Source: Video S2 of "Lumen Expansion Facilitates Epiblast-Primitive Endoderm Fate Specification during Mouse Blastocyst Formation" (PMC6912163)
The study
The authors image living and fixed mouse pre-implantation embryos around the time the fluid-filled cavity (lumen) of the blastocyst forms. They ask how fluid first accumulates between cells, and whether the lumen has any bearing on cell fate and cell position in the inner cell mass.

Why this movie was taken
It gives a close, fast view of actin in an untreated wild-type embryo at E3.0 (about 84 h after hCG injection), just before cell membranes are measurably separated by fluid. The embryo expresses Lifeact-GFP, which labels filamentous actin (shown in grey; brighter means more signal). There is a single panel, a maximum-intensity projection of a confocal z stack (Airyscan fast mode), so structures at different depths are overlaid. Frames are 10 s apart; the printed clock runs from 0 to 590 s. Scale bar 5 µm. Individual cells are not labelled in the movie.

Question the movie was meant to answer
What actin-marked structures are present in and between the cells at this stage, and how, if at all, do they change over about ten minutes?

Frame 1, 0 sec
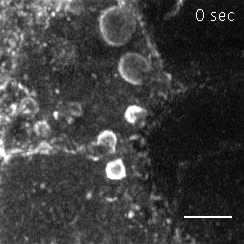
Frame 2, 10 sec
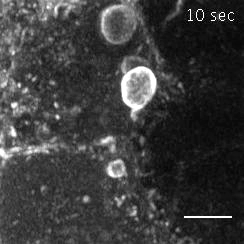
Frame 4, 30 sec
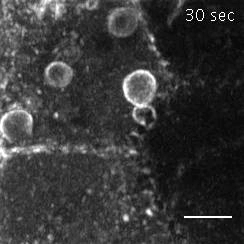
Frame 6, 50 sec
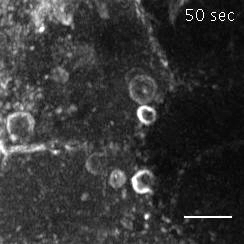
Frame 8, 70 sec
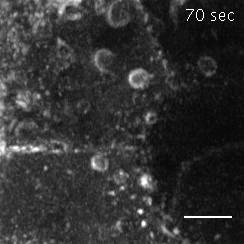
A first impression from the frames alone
Before any cavity is visible, cells run a fast cycle in which 2–5 µm compartments gain an actin coat, shrink and vanish. Seen: hollow actin-coated compartments appear, shrink to spots and disappear within tens of seconds throughout the 590 s, in at least three cells, while the contacts persist. Known: ion-driven water flow is the usual explanation for cavitation, and actomyosin coats help large secretory vesicles empty. Inference: large-vesicle exocytosis may add early intercellular fluid. Coat loss or movement in depth could mimic some single events, but not easily the repeated directional collapses.

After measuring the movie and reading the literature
Actin-coated bubbles shrink and vanish before the cavity
In one mouse embryo about to form its fluid cavity, bubble-like compartments up to about 5 µm across suddenly show an actin shell, shrink and vanish within about a minute, as the paper itself shows and interprets as release of vesicles between cells.

What cannot be tested comes first: this movie shows only actin, flattened in depth, so it cannot show whether any compartment opens, releases fluid or feeds the lumen.

What it does show is clear. Just before the cavity is measurable, the cells in this embryo carry many short-lived actin rings. Each goes from absent or faint to a nearly full-sized shell in one or two 10 s frames, then shrinks to a spot within roughly a minute. With a strict detector, 30 of 31 complete ring tracks shrink, and all 30 do so while the coat is still bright; two shuffled controls gave 2 tracks each. With a loose detector, 61 of 70 shrink and 9 grow, but shuffled frames alone give 22–35 tracks without a bias to shrink, so 70 is not a count of events. Bleaching is strong but gradual and cannot cause such collapses. The word 'cycle' is not supported: new rings arise near old sites more often than displaced controls (12 of 31 versus 5), but this may be preferred sites or broken tracks.

The behaviour repeats in the one other suitable movie, an ouabain-treated embryo: 15 of 16 loose and 10 of 10 strict tracks shrink. The E3.5 stills show small clusters that do not collapse over 60 s.

For the mechanism, I marginally favour the authors' reading, exocytosis of large vesicles that gain an actin coat after fusion (about 48%). The Brefeldin A effect and rings set off from contacts in single slices support it, and similar coats are known in secretory cells. Inverse blebs, inward bulges of the contact membrane that gain actin and retract, are nearly as likely (about 44%). The enlarged side views show coats open at the contact, which fits both. A pre-coat vesicle would decide it; my void test had no power, and the two stills at 0 s disagree by eye. Fading at constant size or movement in depth fits poorly with the strict tracks.

On novelty the answer is plain. The paper titles this video 'Vesicles Are Actively Secreted into Intercellular Space', gives about 60 s, shows the collapse in Figure 1, measures vesicle volume, and already made the Brefeldin A test that the first reader suggested. A further figure marks such a ring as a presumptive secreting vesicle. The nearest known result is therefore the source paper itself; my counts merely restate it. The finding is real, was the movie's intended message, and scores low.

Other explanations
1) Inverse blebs (inward bulges of the contact membrane that inflate, recruit actin and retract). Seen and compatible: near-full size on first appearance, gap at the contact, an actin loop continuous with a contact in Figure S2A, more births near earlier sites than displaced controls (12 of 31 versus 5). Against: Brefeldin A effect, rings apparently detached from contacts in z-slices (neither decisive, as a neck can lie out of plane). Sequence of inflation then actin shell described in endothelium. I recall later mouse-embryo work arguing this but did not find it in three searches: a lead only. About 44%. 2) Coat loss at constant volume or exit from depth: predicts no loss of diameter while bright, or equal growth and shrinkage; 30 of 31 shrink while bright. About 5%, still possible for single events. 3) Endocytic or macropinocytic closure with a coat: about 3%. 4) Bleaching, noise or detector bias: rejected for clear tracks, but not for all loose tracks.

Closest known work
Nearest: PMC6912163 (source, opened): same movie, observation and interpretation. Left as new: only my track counts, which restate it. PMC4359923 (opened, passages): actin coats on fused lamellar bodies contract by myosin II and actin depolymerisation in alveolar type II cells; same kind of event, other cell. PMC9944300 (opened, passages): inverse blebs with actomyosin shell, endothelium; rival mechanism, other tissue. PMC13287814 (opened, passages): human blastoids, vacuoles and suggested exocytosis into microlumens; no Lifeact collapse in the passages read. PMC8096435 (opened by search terms; only a reference title matched). PMC8445475 (opened by search terms; no match for vesicles). PMC4686765, PMC10501449, PMC7348895, PMC10038153: abstracts only, actomyosin coats on secretory vesicles.

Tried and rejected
Dark-void test for a compartment before coating: no power. Using the 70 loose tracks as an event count: rejected, shuffled frames give 22–35. Bleaching as cause of ring loss: wrong time scale. Fading instead of shrinking: rejected for clear tracks. 'Cycle' of one compartment: not supported; site excess is ambiguous. In my first draft I counted 'no neck in the stills' against inverse blebs; enlarged Figure 1C and 1F show the coat open at the contact, so that point is withdrawn. Search for a mouse-embryo inverse-bleb paper: not found.

